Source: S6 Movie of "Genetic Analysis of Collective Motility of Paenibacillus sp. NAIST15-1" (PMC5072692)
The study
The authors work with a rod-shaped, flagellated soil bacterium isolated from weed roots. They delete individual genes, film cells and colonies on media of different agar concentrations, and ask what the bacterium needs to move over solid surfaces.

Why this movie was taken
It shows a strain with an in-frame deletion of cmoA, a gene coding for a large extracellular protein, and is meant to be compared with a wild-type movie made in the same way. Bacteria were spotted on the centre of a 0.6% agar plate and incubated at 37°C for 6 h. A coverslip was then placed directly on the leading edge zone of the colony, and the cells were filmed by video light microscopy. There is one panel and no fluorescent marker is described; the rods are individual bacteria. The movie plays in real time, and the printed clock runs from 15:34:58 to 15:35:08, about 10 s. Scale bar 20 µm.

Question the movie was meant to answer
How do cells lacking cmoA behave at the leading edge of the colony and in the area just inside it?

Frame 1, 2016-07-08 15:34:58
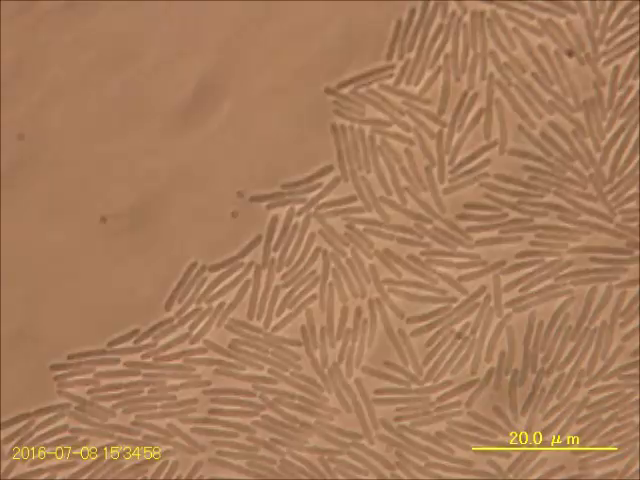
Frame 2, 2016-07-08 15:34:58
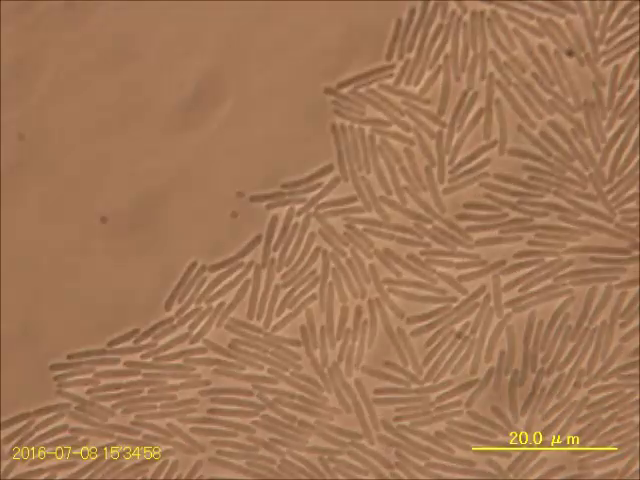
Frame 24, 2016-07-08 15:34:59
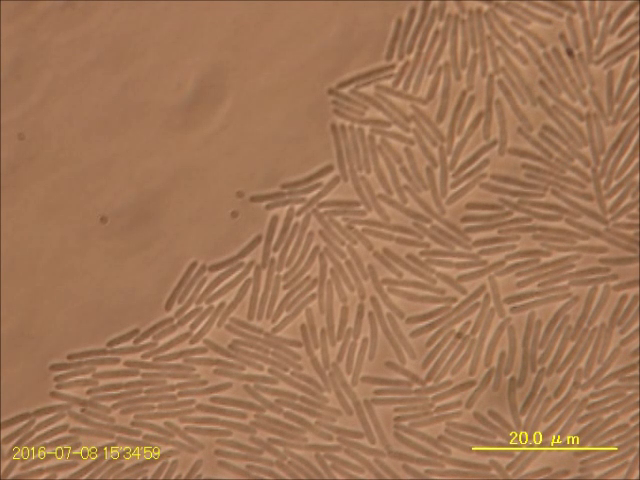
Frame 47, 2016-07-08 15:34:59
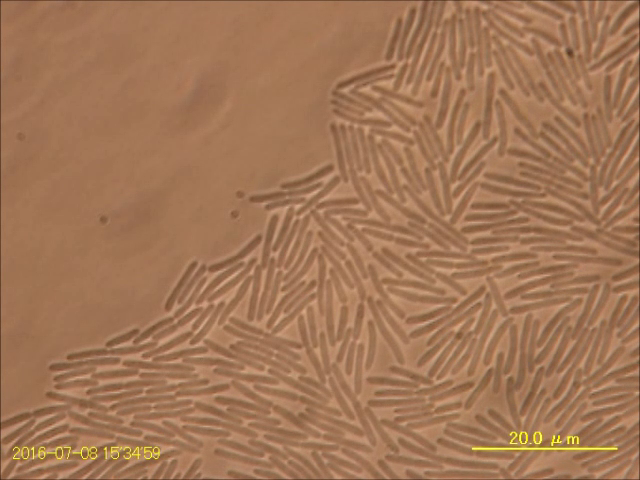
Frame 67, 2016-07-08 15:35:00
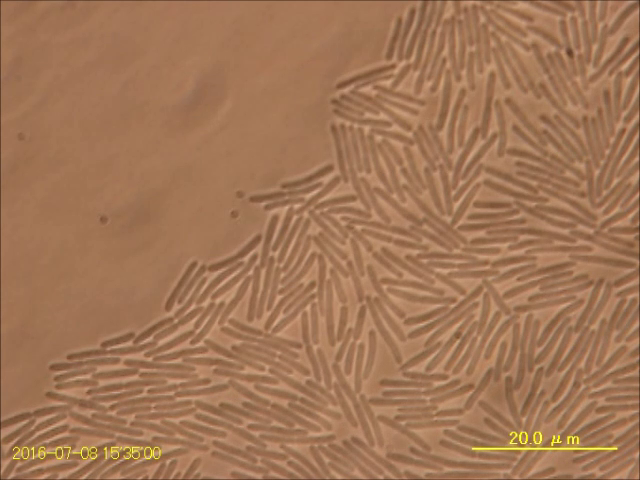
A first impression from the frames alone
Mobility rises gradually with depth instead of switching on just behind the rim. Frames: rim rods hardly move, rods just behind them shift slightly, and deep rods slide and turn throughout. The summary's speed estimates also rise in steps with depth. Inference: two explanations differ. The liquid film may thin toward the edge, or a pinned rim may act as a rough wall whose jamming spreads inward through rod contacts, with no film gradient needed. If jamming explains it, loss of CmoA would only need to affect the outermost row.

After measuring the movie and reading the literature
Swarm mutant's stillness reaches well behind its edge
In the one filmed colony edge of a bacterium lacking the CmoA protein, the outermost cells are nearly frozen and the cells behind them stay sluggish for about two to three cell lengths, before movement rises to a plateau some five cell lengths in, at similar crowding.

First, what could not be tested. Whether the slow edge comes from a thinning film or from a pinned row of rods needs film thickness, a view without coverslip, a second mutant field and a packing-matched wild type. None exists here, so the cause is open and all numbers describe one edge in one movie.

What is seen: the outermost rods of the cmoA mutant sheet are nearly frozen for 10 s, and the stillness does not end with them. Image self-correlation after 4 s falls from 0.96 at the rim to about 0.4 at 5-12.5 um and about 0.1 beyond 25 um. Mean patch speed rises from 0.11 um/s at the rim to 0.29 on that shelf and 0.84 beyond 30 um. Speed is higher inside in 9 of 9 lanes, and the best single step lies at 12.5 um or deeper in all nine, so motion does not simply switch on behind the rim. 'Gradual' is only partly right: a step beats a line in 5 of 9 lanes, there is an early drop in correlation at 4-5 um followed by a shelf, and speed falls again from 0.90 to 0.68 um/s beyond 40 um. The average is smooth partly because the slow zone is ragged.

Crowding, by a crude measure of open space, does not explain the trend: all 4 classes show it, and the partial correlation with depth is 0.73. Open space does have a weak link with speed, partial 0.18. This does not decide between film and jamming, since a wall can act through contacts at constant packing. The other tests conflict: long-lag displacement is not more caged near the rim, short-lag displacement looks more so but is noise-limited, and motion normal to the rim is slightly lower, as a wall or simply rim-parallel rods would give. My inference is a mixture, about 40%.

Wild-type groups on the same agar move at about 1.5 um/s without depth trend, but are small; wild-type clusters on harder agar also have slower rims, at poor precision.

The paper reports stalling at the edge and movement just inside, explained by a thin fluid layer, without a profile in the passages and figures examined. Edge immobility through liquid shortage or meniscus clamping is known in other swarmers. Two E. coli papers that may hold a profile could not be opened. What remains new is a quantified depth profile of a known behaviour; the wall-only role for CmoA is untested.

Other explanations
(1) Pure film gradient, drag easing inward: 25%. For: depth effect at fixed packing. Against: lane differences at equal depth (0.13 to 0.51 um/s at 5-8 um); shelf at 5-12.5 um. (2) Pure jamming from a pinned outer row: 20%. For: frozen rim, shelf, patchiness, step-like fronts in 5 of 9 lanes; constant packing does not exclude constraint passed through contacts. Against, both weak: displacement from 0.5 to 2 s is less caged near the rim (exponent 0.71-0.85 within 8 um, 0.54-0.67 deeper; survivor bias), and motion normal to the rim is only slightly suppressed (rms normal/tangential 0.11/0.17 at 0-1.5 um, 0.17/0.16, 0.23/0.30, 0.39/0.48, 0.32/0.41 to 12.5 um; then 0.67/0.64). The lower normal component in 4 of 5 bins within 12.5 um is as a wall would give, but rods there also lie along the rim to 8 um (|cos to normal| 0.35-0.43), which gives the same. Early-time exponents (0.1-0.5 s: 0.33-0.74 within 8 um, 0.80-0.95 deeper) point towards caging, but noise floor also lowers them. (3) Coverslip pressure or edge drying: 13%. For: coverslip present, edge is where gap would be least. Against: WT rods under a coverslip move at about 1.5 um/s on 0.6% agar; no slowing over 10 s; but neither tests the mutant edge. (4) Tracking or optical artefact: 2%. Two measures agree. A first optical-flow run gave the opposite trend (0.51 at rim to 0.33 um/s deep) with a failed mask and over-smoothed flow; discarded.

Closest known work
Nearest opened: PMC5072692 (the source): stalled rim, active inside, thin-film cause; what is left as new is only the depth profile, its shelf and raggedness, and the packing control, in one movie. PMC11623706 (opened): B. subtilis isolated swarmers immobile through local liquid depletion, and cites Turner et al. for E. coli stalls mostly at the colony edge; differs in low density and in using neighbour number, not distance from the edge. PMC5296600 (opened): B. subtilis leading-edge cells clamped by the meniscus and transiently immobilised; no depth profile in passages read. PMC4613199 (opened): bead-flow PIV near the B. subtilis edge, not rod speed by depth. PMC6491038: title and abstract opening only. PMC2872219 and PMC2897679 (E. coli swarm papers, leads from memory or citation) could not be opened and may hold such a profile.

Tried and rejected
Optical flow with bad mask (opposite trend) and inverted mask: discarded. Specks as drift reference: rejected, also in S5. Local open space and alignment as the main cause: not supported, though void has a weak link with speed. Slowing during the clip: not seen. Caging exponents and normal/tangential motion as film-versus-jamming tests: indecisive, with evidence both ways. WT clusters as matched control: not matched.

